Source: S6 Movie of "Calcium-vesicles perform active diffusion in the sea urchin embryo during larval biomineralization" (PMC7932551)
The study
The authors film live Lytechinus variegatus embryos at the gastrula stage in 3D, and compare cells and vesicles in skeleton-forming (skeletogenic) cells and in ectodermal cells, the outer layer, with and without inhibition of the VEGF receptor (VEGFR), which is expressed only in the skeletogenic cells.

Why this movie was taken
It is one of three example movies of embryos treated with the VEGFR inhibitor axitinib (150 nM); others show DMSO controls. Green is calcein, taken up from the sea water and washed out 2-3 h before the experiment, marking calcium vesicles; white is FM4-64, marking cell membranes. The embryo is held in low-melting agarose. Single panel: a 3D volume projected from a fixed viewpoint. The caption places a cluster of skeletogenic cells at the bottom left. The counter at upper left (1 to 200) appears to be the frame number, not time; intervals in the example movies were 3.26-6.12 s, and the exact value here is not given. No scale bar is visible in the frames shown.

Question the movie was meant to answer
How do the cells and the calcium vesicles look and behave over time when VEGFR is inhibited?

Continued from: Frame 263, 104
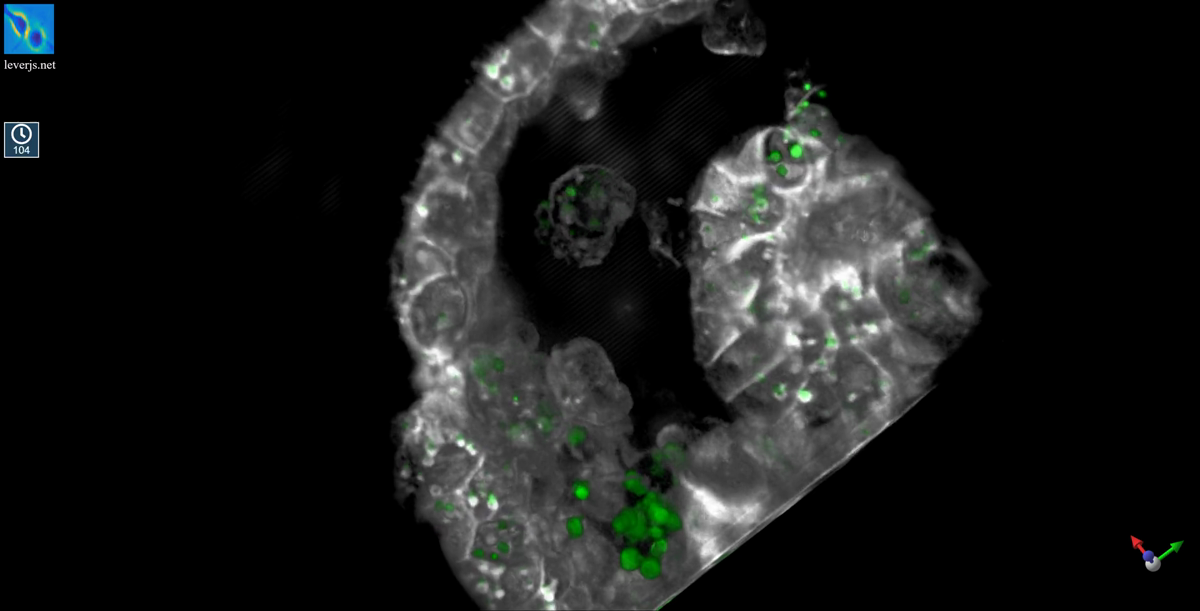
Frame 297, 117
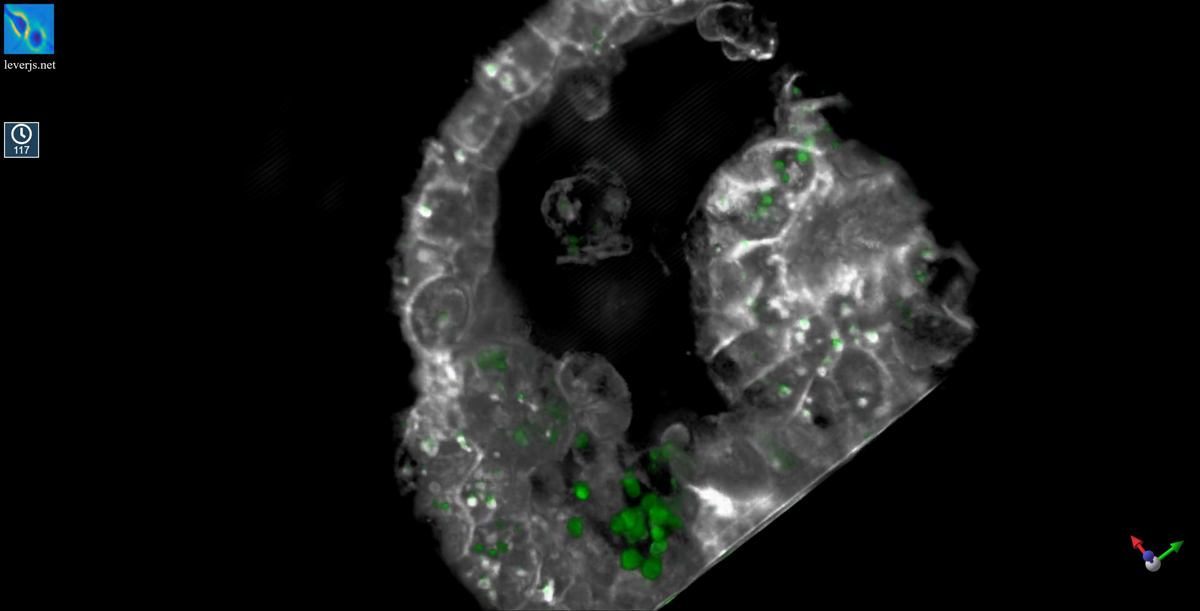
The cells at the presumed gut tip remodel their protrusion: the slender process becomes a thicker, membrane-rich stalk, and by clock 115–117 it carries a tapered side branch. Actin-driven extension is more likely than blebbing here, because the branch is pointed rather than round. Most of the calcein vesicles in the process dim or leave view, so organelle entry may be transient, though depth shifts could also hide them. Just below, the three-vesicle group persists but dims at the end, while a blurred calcein patch in the neighbouring cell resolves into distinct vesicles, probably as they come into view.

The lobed cell beside the ectoderm extends rounded lobes toward the gut tip from about clock 113. The lower rounded cell instead smooths its lobed front into one dome by clock 110, as cortical contraction would do. The isolated cell stays roughly round to clock 113, then develops a flat membrane shelf.

The skeletogenic cluster's vesicles remain confined, with no spicule visible.

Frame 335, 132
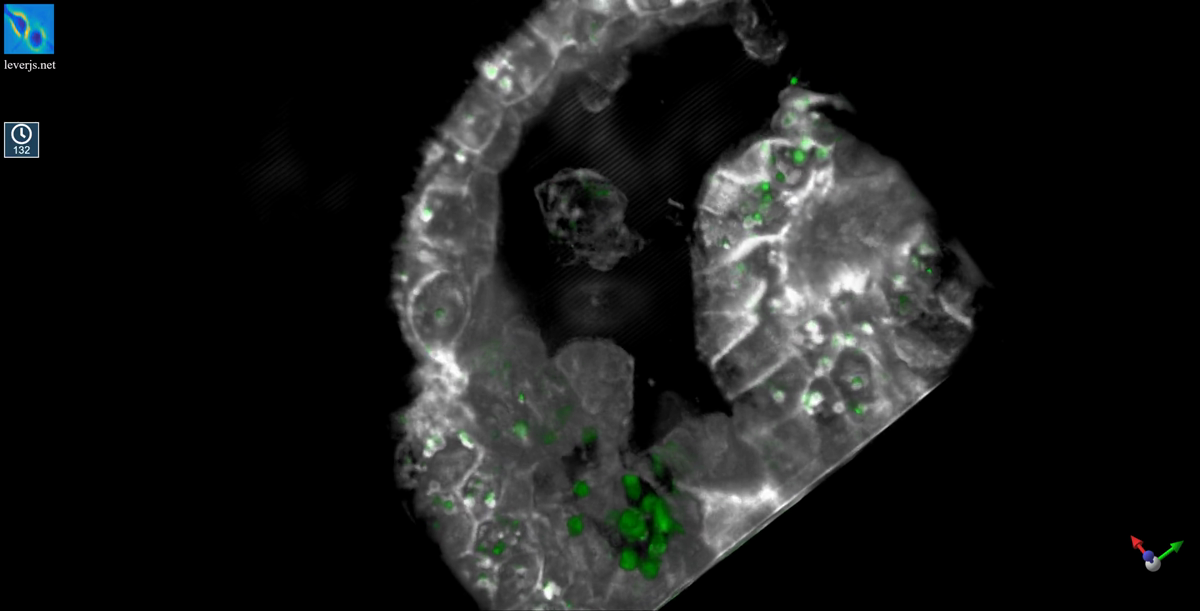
The presumed gut cells keep rearranging their calcium stores without emptying them. In the cell below the tip, the calcein group spreads into a short chain by about clock 127, and some members show a calcein rim around a paler centre, as large endosome-like compartments might. Lower down, two calcein spots appear inside one outlined cell by clock 127, and membrane-dye-rich vesicles gather at its border by clock 132. Endosomal traffic could do this, but gut borders also sharpen, so a depth shift probably contributes.

The large-vesicle group at the base also reorganises, for the first time as a whole: by clock 123 a dark gap separates a central clump from a row along the gut-facing side, running down to the lowest vesicle. This is a slow rearrangement or a turn of the group rather than directed transport, and no spicule is visible.

At the gut tip, the branched stalk reshapes into a hook, and a compact calcein spot sits at its apex from clock 127 to 132, so a vesicle can remain in a thin process. The upper ectodermal stub swells again around clock 122–127, then shrinks. The isolated cell absorbs its shelf, rounds up by clock 127, and extends a ragged lobe by clock 132. The lower rounded cell becomes taller and flat-sided; its very straight edge may be partly a scan-motion effect.

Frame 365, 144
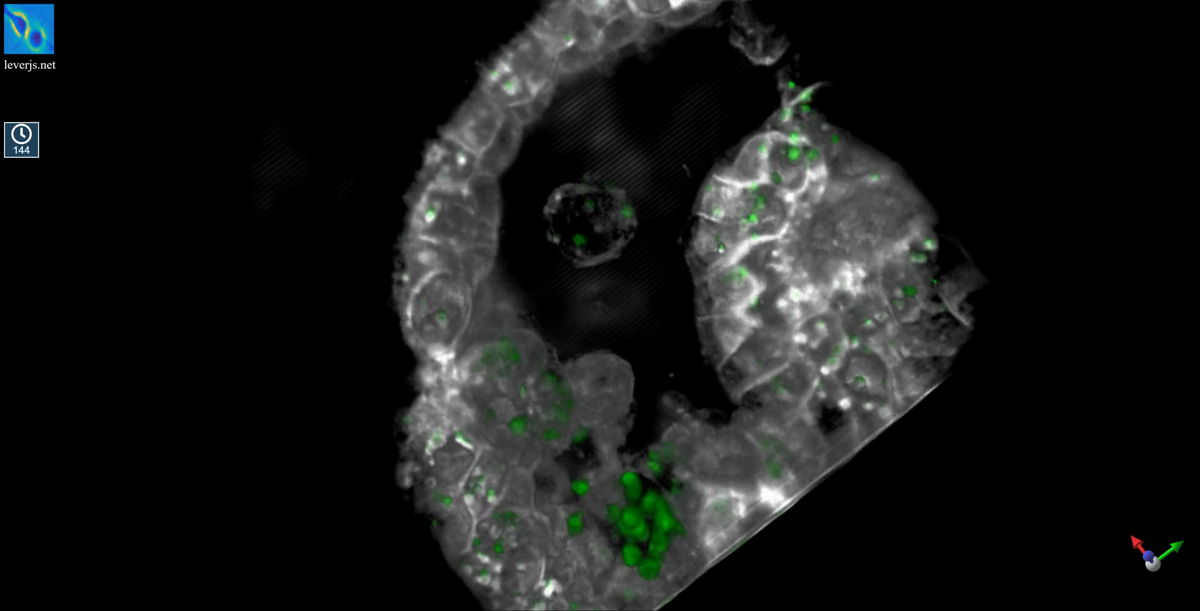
The isolated blastocoel cell runs through another shape cycle. It pulls in its ragged lobe by about clock 136, stretches to a point on its ectoderm-facing side at clock 138–140, then rounds into a compact sphere by clock 144, as renewed cortical contraction would produce. Its calcein separates into distinct vesicles near the rim. A ruffled membrane patch on its gut side at clock 138–140 is nearly gone by clock 142; it could be a brief protrusion or part of another cell crossing the imaged depth.

The lower rounded cell loses its flat side and becomes a dome, while the upper ectodermal stub withdraws. At the gut tip, the hook narrows into splayed strands, and several calcein spots now line the process, strengthening the case that vesicles enter thin protrusions. The chain in the gut cell below persists.

Among the pale cells on the ectoderm's inner face, a rounded cell shows its calcein vesicles more clearly by clock 144, arranged around a vesicle-free centre that may be the nucleus. Its position, pale membrane and many vesicles suggest a member of the skeletogenic cluster. In the large-vesicle group beside it, the gut-side row and central clump stay apart, and another vesicle becomes visible at the clump's edge; none leaves and no spicule is visible.

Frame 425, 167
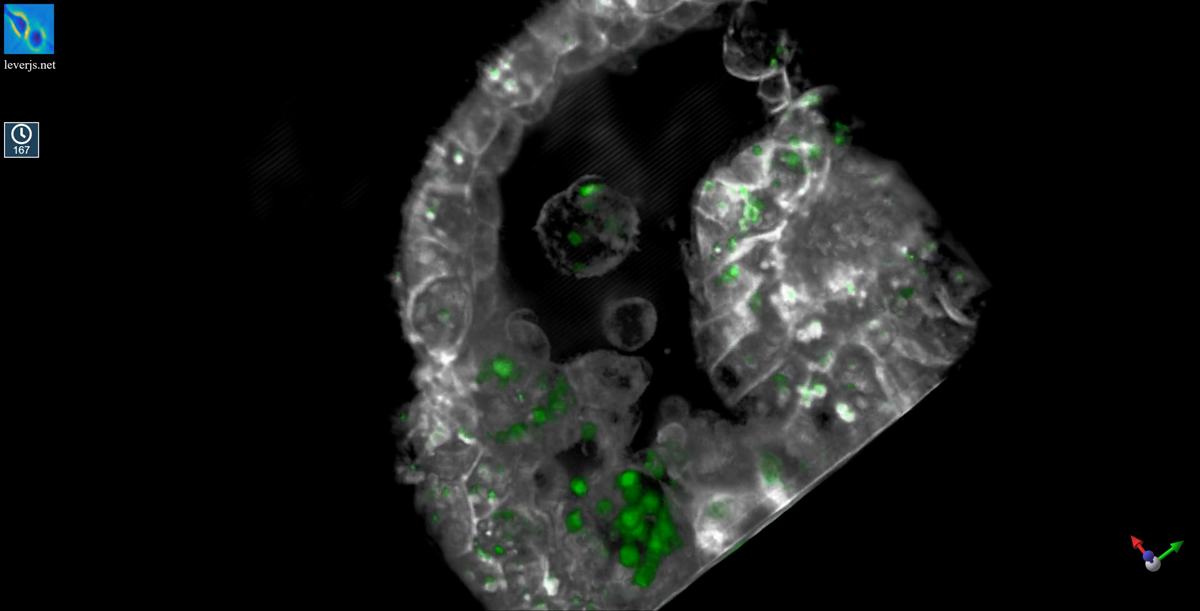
The large-vesicle group changes shape: by clock 156–164 its gut-side row reads as a narrow, nearly continuous calcein column, with the lowest vesicle drawn out at its end. Vesicles lining up or overlapping in depth would produce this, and fusion is possible, but the column is no brighter than the vesicles, unlike the very bright, three-armed spicule of a control embryo. I do not read it as mineral. A small vesicle also becomes visible beside the group.

In the pale, probably skeletogenic cell nearby, vesicles spread around the centre gather into a band by about clock 162, while a compact bright spot appears near its upper neighbour. These vesicles move more freely than the large ones, though depth shifts add to the change. A thin-walled, vesicle-free bulge, probably a bleb, swells from the same group.

The ring-like blastocoel cell probably comes back into the imaged depth: a faint crescent at clock 151–155 closes into a dark-centred sphere by clock 159 and enlarges; a bleb in cross-section remains possible. The lower rounded cell pushes out a smooth bud and absorbs it into a broader, irregular front by clock 167. The isolated cell goes angular, then rounds again. In the gut cell below the tip, the calcein chain clumps, spreads and by clock 167 outlines ring-like compartments. Beyond the tip, the fragmentary cell fills out into calcein-bearing lobes, one touching the stalk.

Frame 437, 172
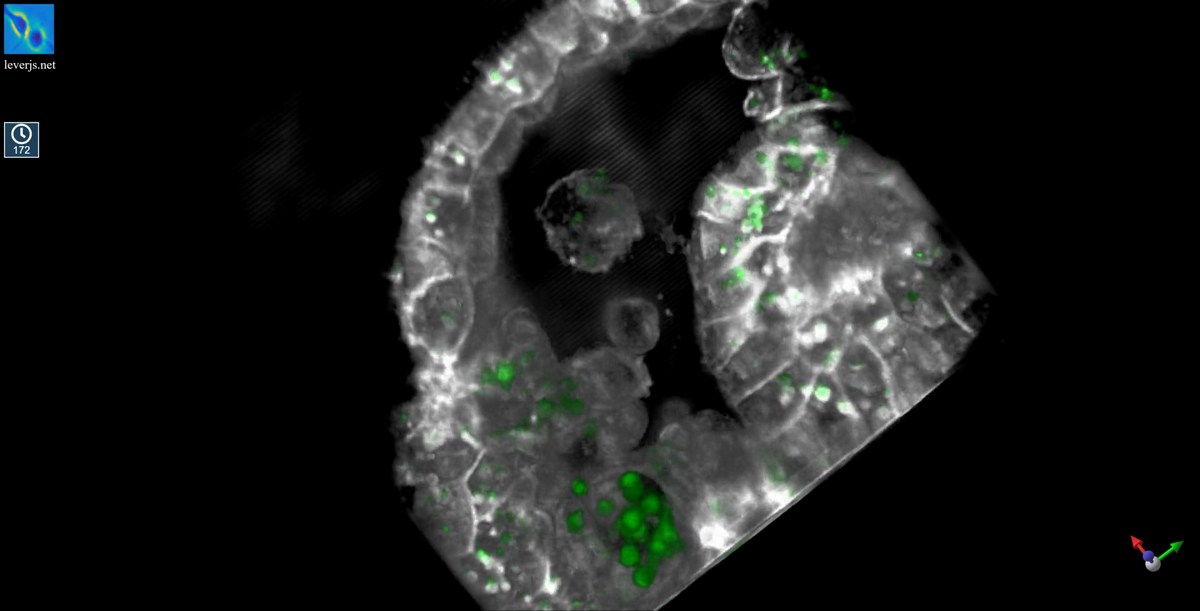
The gut, pale mesenchyme and free blastocoel cells probably shift slightly in depth together, so the fading calcein here is unlikely to be release. The isolated cell's bright rim vesicle dims from about clock 170 as membrane haze spreads over its interior. The ring-like cell's dark centre fills from one side, and the bright calcein spot in the pale, vesicle-rich group blurs, while gut borders near the base sharpen.

Real surface activity probably continues as well: the isolated cell's smooth rim turns scalloped, and the lower rounded cell's front becomes jagged while a rounded lobe fills in below it. Faint membrane fragments between the isolated cell and the gut, seen on and off since the thin strand near clock 61, are prominent again by clock 171–172, reaching from the gut toward the cell. They are possibly thin protrusions passing through the imaged depth.

In the gut cell below the tip, the paler-centred calcein compartments persist as a compact, brighter cluster, supporting stable endosome-like storage. At the tip, a calcein spot appears at the end of the side process by clock 170 and stays, while the rounded loop beside it shrinks. The large vesicles stay confined: those of the central clump look distinct, whereas the gut-side column remains merged in projection. There is still no spicule.

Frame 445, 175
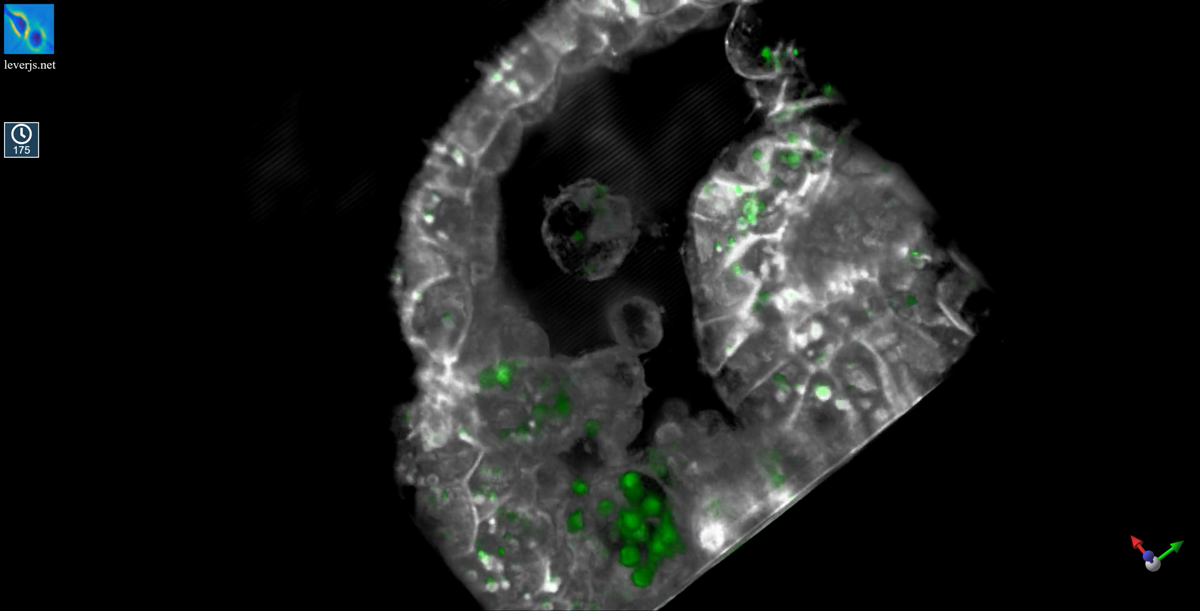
The tissue probably shifts again in depth, exposing different cell interiors. In the ring-like cell, the dark centre that had partly filled becomes clear by clock 174. The isolated cell's interior haze gives way to a large, membrane-poor region by clock 174, with a calcein vesicle at its edge and a grey patch opposite. This could be cytoplasm or the nucleus seen in section rather than a newly formed vacuole.

Some surface remodelling is probably real. The isolated cell stays roughly round but grows small points on its upper edge, and the membrane fragments between it and the gut thin out, as a retracting or departing protrusion might. At the gut tip, the rounded loop disappears and fine, pointed strands remain, more like filopodia than blebs.

In the gut cell below, the paler-centred calcein cluster persists with only slight rearrangement. The skeletogenic vesicles keep their arrangement, with no spicule, so calcium stores remain stable while surfaces change within seconds.

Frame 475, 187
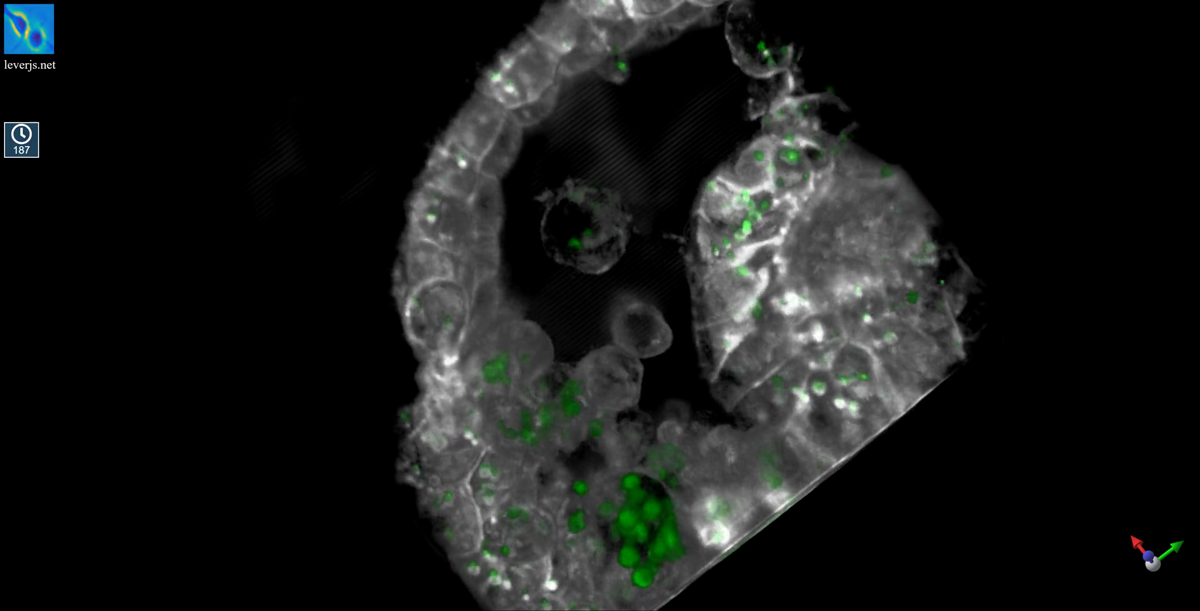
The lower rounded cell and its ring-like neighbour smooth their surfaces, as cortical contraction after blebbing would do. The lower cell's jagged front becomes a dome by about clock 183. The ring-like cell rounds up as its dark centre fills around clock 179–181, then enlarges into a smooth oval by clock 187, though depth change could account for some of the growth. The isolated cell raises a point near clock 179, is nearly round at clock 183, and is ragged on one side by clock 187, another quick cycle.

In the gut cell below the tip, the compact calcein cluster stretches into a chain by clock 181, then loosens into separate spots. Gradual change in one cell while nearby borders barely move favours real endosomal rearrangement, with no sign of emptying. A small calcein-bearing bulge appears on the upper ectoderm's inner face from about clock 181, possibly a new bleb or a cell entering view. In the pale, probably skeletogenic group, the bright calcein spot blurs around clock 181, probably through depth, and the neighbouring vesicles scatter and regather.

In the large-vesicle group, the lowest vesicle is round again by clock 178, so its drawn-out shape did not mark the start of a growing rod. The group stays confined, without a spicule.

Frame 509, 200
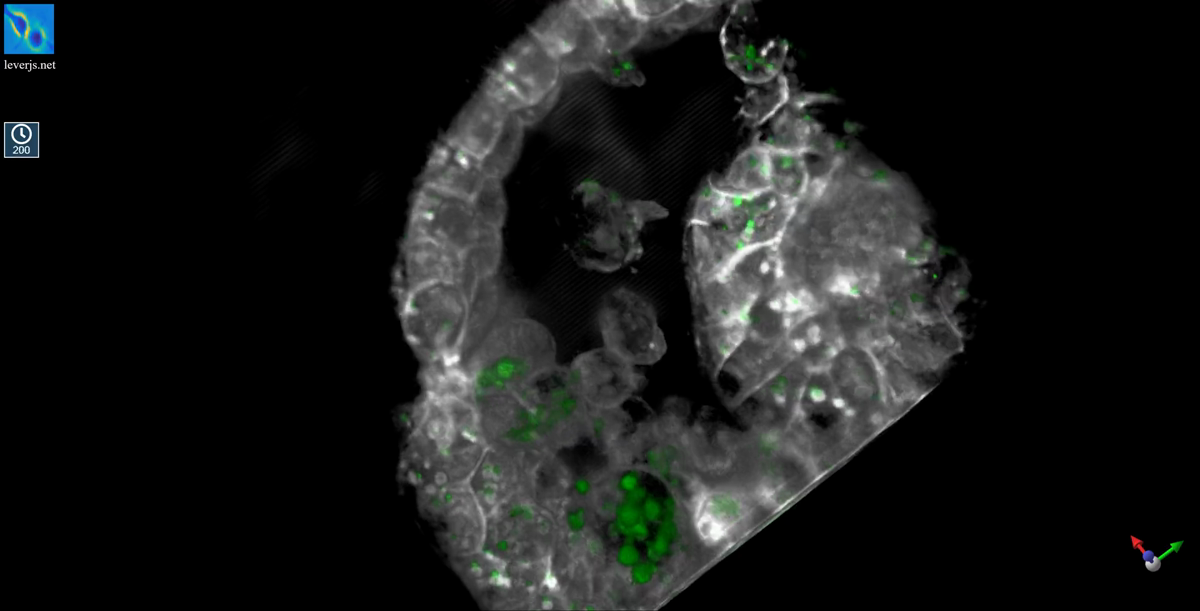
The isolated blastocoel cell switches from a rounded to a protruding state. Its interior fills with membrane signal by clock 191, small points appear on its gut-facing side by 196, and these give way to a blunt process by 200 while calcein gathers mostly along the opposite, upper edge. Local actin-driven extension is probable, since the process is narrower and less round than the earlier blebs. The ring-like cell lengthens as its dark centre fills, though a changing section could contribute. The upper ectodermal bulge seen last time persists and tapers, with calcein still inside.

In the gut cell below the tip, the calcein chain regroups into a ring-like compartment and spots around clock 193–196, then thins to a short row, continuing the endosome-like rearrangement. In the pale, probably skeletogenic group, one calcein spot sharpens again by clock 190, supporting depth blur rather than release, and the vesicles beside it form a diffuse band.

To the end, the large vesicles stay clustered without a visible spicule; those that can be followed have moved by only about one vesicle diameter since clock 1, little more than the tissue itself has drifted. Under VEGFR inhibition, calcium storage and cell motility persist here; whether their rates changed requires quantitative comparison with the DMSO controls.

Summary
Sea urchin embryos take calcium from sea water into vesicles, and skeletogenic cells are thought to use such stores to build spicules. Here calcein taken up before imaging marks stores that persist for 200 counts, roughly 11–20 min if the interval matches the other movies. The lower left, where the caption puts the skeletogenic cluster, holds two populations. Large vesicles in an oval, membrane-poor space, probably one or a few large cells, move by only about one diameter overall; they split into a clump and a row by 123, read as a column at 156–170, then show a rounded end again by 178. Pale, rounded cells beside them, probably skeletogenic, show many smaller vesicles that regroup, most clearly from 144.

The blastocoel cells are highly dynamic. The upper ectodermal cell extends a lobe from about 27, inflates it by 40 and withdraws it by 97. The isolated cell alternates between round and irregular, ending with a blunt process at 200. Pressure-driven blebbing and actin-driven extension probably both contribute. Presumed gut cells rearrange their calcein, forming paler-centred compartments. More calcein becomes visible in several tissues as the movie proceeds; with the dye washed out, this probably reflects depth drift or display contrast, not uptake. Sudden losses, as at 2, were probably tissue movement.

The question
The movie answers partly. With VEGFR inhibited, cells of the cluster still hold abundant calcein vesicles, with no obvious directed stream, release or spicule. A control embryo with a small spicule shows a three-armed calcein body brighter than the vesicles; nothing comparable appears here. Another control, filmed before spicule formation, also has calcein vesicles and moving mesenchyme, so these features alone do not distinguish inhibited from normal. Other work describes active diffusion of calcium vesicles in skeletogenic cells, over shorter distances where actomyosin is stronger, and finds that these cells fail to migrate to their proper positions when VEGFR is blocked (PMC10994658). Calcium storage therefore persists without VEGFR signalling, although when inhibition began relative to loading is not stated. Whether vesicle number, speed or directionality changed needs 3D tracking in many embryos. Drift and uncertain lineages limit this view, and absence of a spicule here does not prove absence elsewhere.

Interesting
1. The large vesicles lie in a membrane-poor space without obvious FM4-64 rims and keep their grouping, whereas the smaller vesicles in the pale cells regroup within tens of counts. A similar large cell packed with big vesicles lies beside the pale cluster in another inhibited embryo. It could be an overloaded skeletogenic cell or another mesenchymal type; confidence is low. A skeletogenic marker such as 6a9 together with calcein, in inhibited and control embryos, would tell.

2. Blastocoel cells repeatedly bleb, and calcein vesicles sometimes follow the membrane front (31–52) and sometimes fill the protrusion (81–84). VEGFR inhibition does not stop this motility, but it may be normal or stress-induced. Blebbing is moderately likely; its cause is unknown. Lineage labels, live actin and myosin reporters, blebbistatin, and untreated or dye-free controls would help.

3. A presumed gut cell rearranges calcein between chains, spots and paler-centred compartments (123–200), perhaps by endosomal fusion and sorting for ion handling. Confidence is low because projection can merge vesicles. Faster single-cell imaging with Rab5, Rab7 and lysosomal markers, plus an independent calcium measurement, would test it.

